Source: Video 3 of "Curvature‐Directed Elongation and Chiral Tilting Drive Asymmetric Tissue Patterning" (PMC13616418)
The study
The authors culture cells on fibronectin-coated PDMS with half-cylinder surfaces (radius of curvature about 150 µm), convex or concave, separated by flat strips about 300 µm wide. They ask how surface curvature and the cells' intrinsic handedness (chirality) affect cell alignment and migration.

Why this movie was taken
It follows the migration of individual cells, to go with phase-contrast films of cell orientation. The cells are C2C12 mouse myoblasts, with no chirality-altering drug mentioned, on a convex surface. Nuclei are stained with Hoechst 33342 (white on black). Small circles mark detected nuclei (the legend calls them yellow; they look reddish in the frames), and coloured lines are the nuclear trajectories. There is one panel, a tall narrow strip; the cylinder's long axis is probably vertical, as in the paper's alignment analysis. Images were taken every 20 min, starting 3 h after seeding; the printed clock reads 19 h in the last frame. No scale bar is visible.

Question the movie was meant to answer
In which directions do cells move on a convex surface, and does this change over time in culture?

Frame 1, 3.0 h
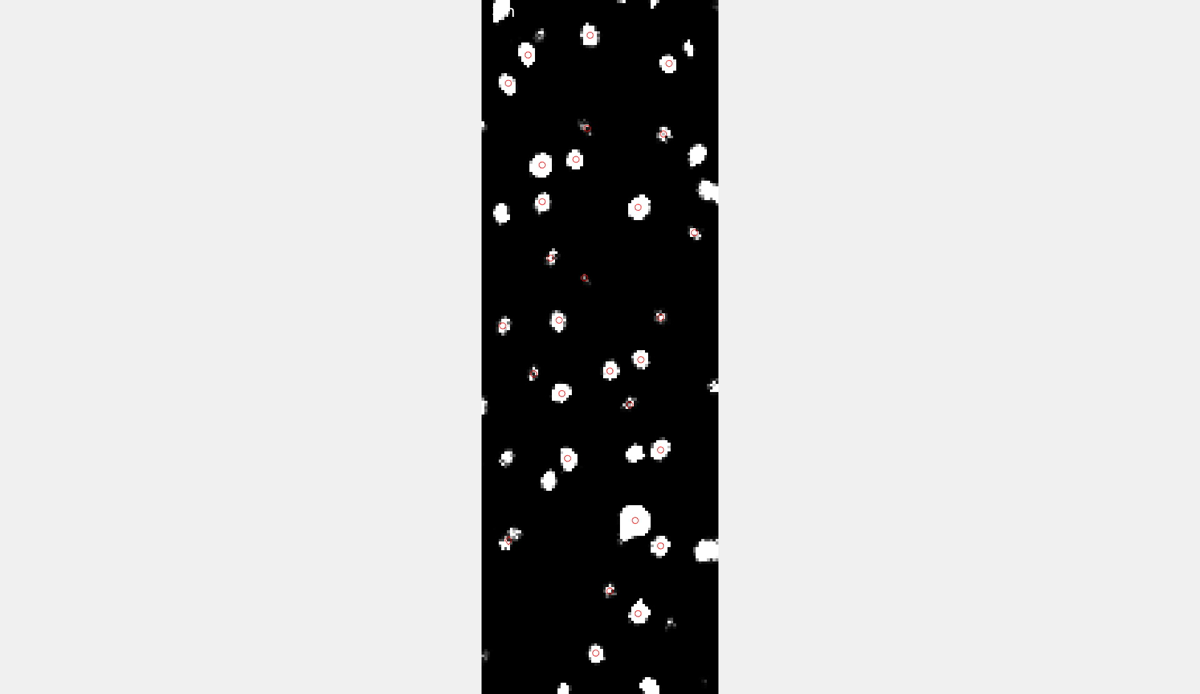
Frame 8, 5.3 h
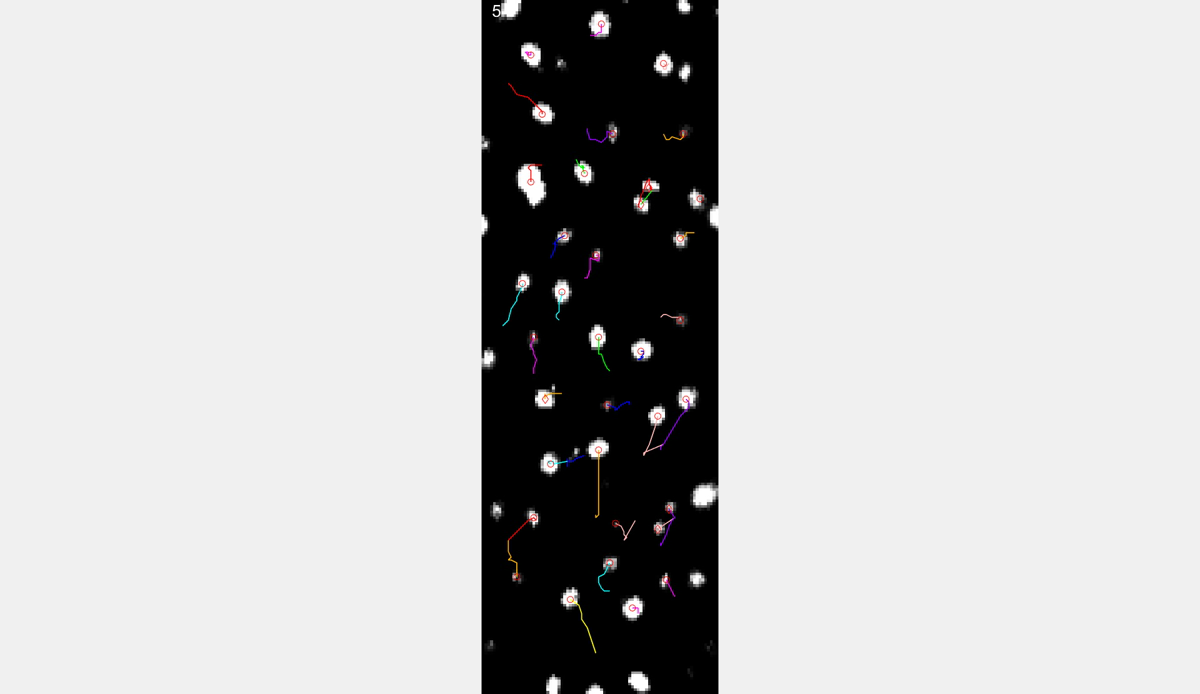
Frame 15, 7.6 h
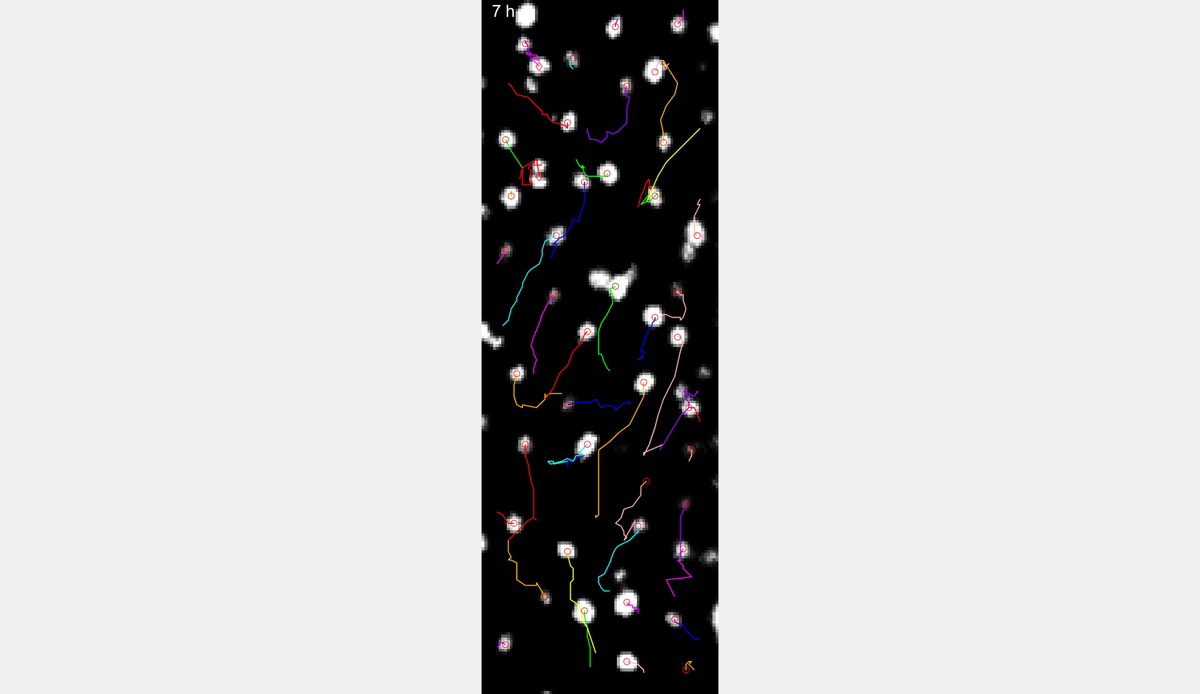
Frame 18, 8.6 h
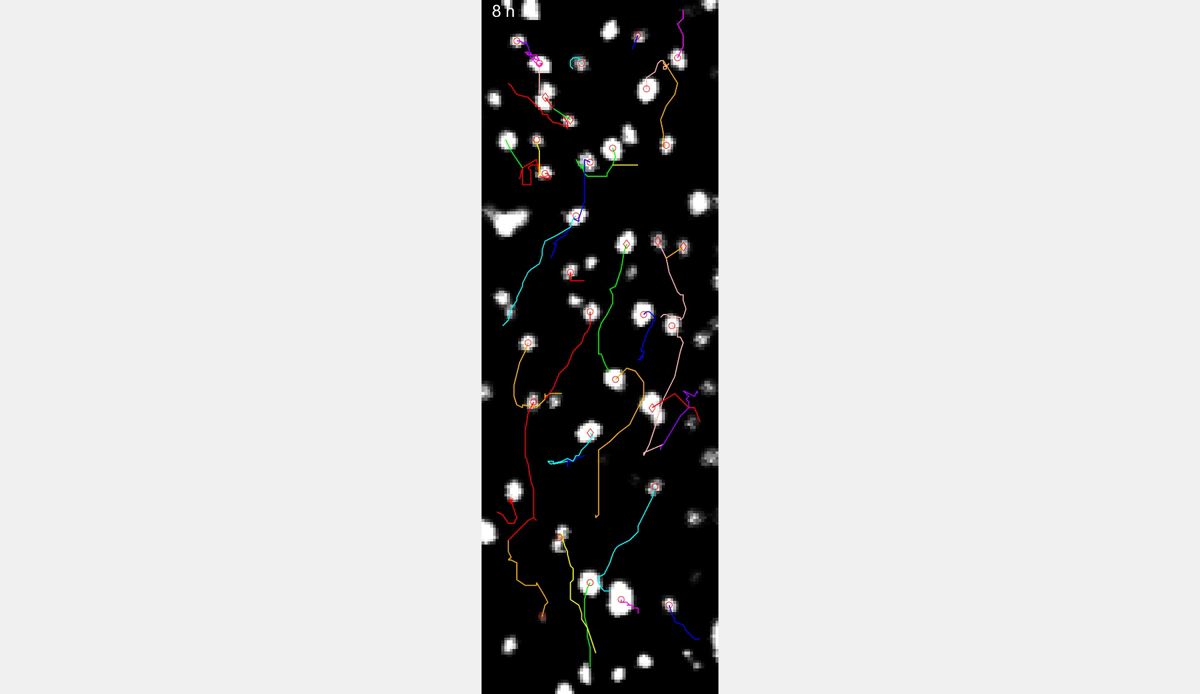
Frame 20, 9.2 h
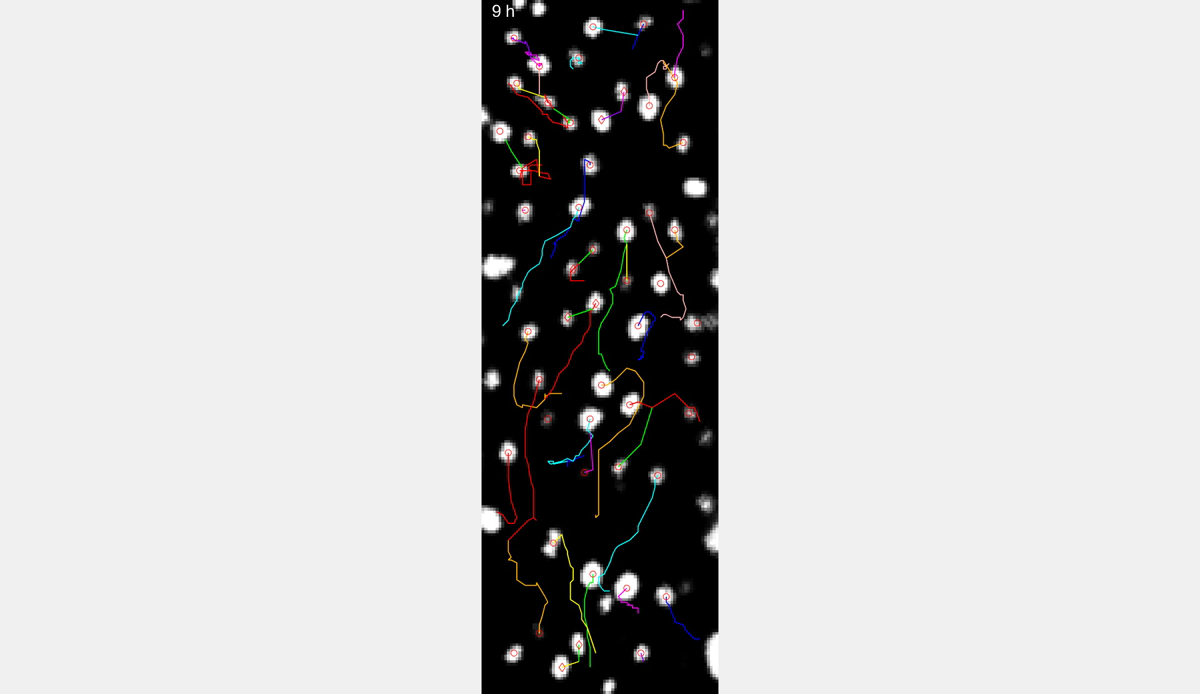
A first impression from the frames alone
Axial preference appears first and a one-sided lean follows hours later. The notes record steps close to 0° tilt at 3-5 h, 9-17° at 5-10 h and about 15-20° clockwise afterwards, while oval nuclei already lay mostly along the axis at 3 h. A delay between curvature alignment and lean suggests two separable processes: fast avoidance of bending, then slower build-up of a handed actin or adhesion organisation, or a contact-dependent one. A fixed camera or cylinder misalignment should give the same tilt from the start, as long as alignment is strong enough to measure it. The early estimate is weak because few cells were aligned. The handed cause is inference.

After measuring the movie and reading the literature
Nuclei align first, then lean to one side
In one ridge movie, elongated nuclei at first pointed along the ridge without a preferred side (23 of 42 leaned clockwise) and later mostly leaned clockwise (108 of 147), a sequence the paper itself reports, while the cells' movement directions were too scattered to show any delay.

When myoblasts settle on a convex ridge, do they first line up along it and only later lean to one side? In this movie the answer depends on what is measured, and several tests came out against the claim.

The first reader relied mainly on steps. Re-tracked by segmentation and separately from the printed circles, early steps are weakly axial and their tilt is poorly fixed: 8.5 deg [-10,25] at 3-5 h, 17 [-1,31] at 5-7 h, 6 [-2,12] at 7-9 h, then 14-18. None of 20 overlapping comparisons shows a change in tilt; concentration rises in 19. Power is low early (0.39 at 3-5 h), so a delay is neither shown nor excluded. By the reader's own refutation test, the step version fails.

The other convex film also fails to show it: lean 21 deg [3,40] at 3-5 h and 21 late, with only order increasing.

Nuclear shape does show a change. At 3-7 h elongated nuclei lie along the axis without a side: 23 of 42 lean clockwise. After 10 h, 108 of 147 do; mean tilt goes from 5 deg [-8,17] to 20 [14,25] (permutation p 0.017). Alignment is strong when tilt is near zero, so this is not weak alignment. Pixels are square, and the concave control gives another angle, although small concave nuclei read near vertical early. Fixed misalignment cannot produce a change, but true zero is unverified because no wall is visible.

Whether individual cells turn is less clear. Of nuclei seen at 3-7 and 7-10 h, 12 of 26 turned clockwise; from 7-10 h to later, 24 of 33 did. Replacement of one population by another is not excluded.

The source paper reports this sequence as its main conclusion (abstract; Fig 3 text; Discussion), with many images per time point and reversal by latrunculin A. It says early migration directions fluctuate. Two of its figures qualify the story: single cells already lean about 7 deg at 6 h, and NIH 3T3 on convex surfaces hardly change from 6 to 24 h. Density enlarges the lean at its highest level, so crowding may amplify it.

Seen: a delayed lean of the nuclear population in one strip. Untested here: handedness as cause, and two separable processes; one slowly growing tilt fits equally. Nothing is new beyond the nuclear readout and the note that the steps and the example convex film do not themselves show the delay.

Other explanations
(1) Fixed camera or cylinder misalignment: cannot make a change of 15-20 deg, but absolute zero is unverified because no wall shows; in Video 1 walls are within 0.7 deg of vertical. About 5% for the change.
(2) Constant tilt with only concentration rising: fits all step data and Video 1; about 50% for steps. For nuclei it is disfavoured, p 0.017-0.024.
(3) Population replacement or cells entering the strip, rather than cells turning: not excluded; 3-7 to after 10 h only 9 of 16 followed nuclei turned cw. About 25%.
(4) Contact or crowding: detected nuclei rise from about 40 to 63 per frame, confounded with time. Not required, since single cells lean at 6 h; can amplify, since high density gives a larger convex angle (Fig S6A). About 20% as a main contributor.
(5) Segmentation artefact: mostly rejected, with the small-nucleus caveat. About 7%.
(6) Chance patch in one field: cannot be excluded from one strip.
Percentages are not exclusive: (3) and (4) can coexist with the best explanation.

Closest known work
Nearest: PMC13616418, the source (opened). Same movie, cells and claim: axial first, then cw tilt. Left over as new: only the readout (nuclear long axis in Video 3) and the finding that steps and Video 1 do not show the delay.
PMC8505749 (passages opened): airway smooth muscle on cylinders, random at 3 h, angled on convex surfaces eventually; other cell type, no axial-first stage in the passages read.
PMC10999733 (passages opened): MC3T3-E1 tissue on negative Gaussian curvature shifts to left-handed over weeks; other geometry and time scale.
PMC6190404 (passages opened): C2C12 on flat stripes, nuclear long axis as chirality readout at 12 h; no curvature, no time course in the passages.
PMC10942803 and PMC6432717: abstracts in search only, not opened.

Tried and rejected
Delay in steps: not found, two detection sets, two lags, five windows. Left/middle/right thirds: early intervals too wide. Non-square pixels: rejected. Nuclear size effect: trend similar in both classes, overlapping intervals. Motion and nuclear axis decoupled early: not found. Static texture behind the early tilt in Video 1: unchanged after subtracting the time median. Early same-nucleus turning: not found, 12 of 26; my earlier wording that nuclei followed before 12 h turn cw is narrowed accordingly. Not possible here: ridge-wall reference, mirrored mounting, drug, replicate strips, main Fig 3.

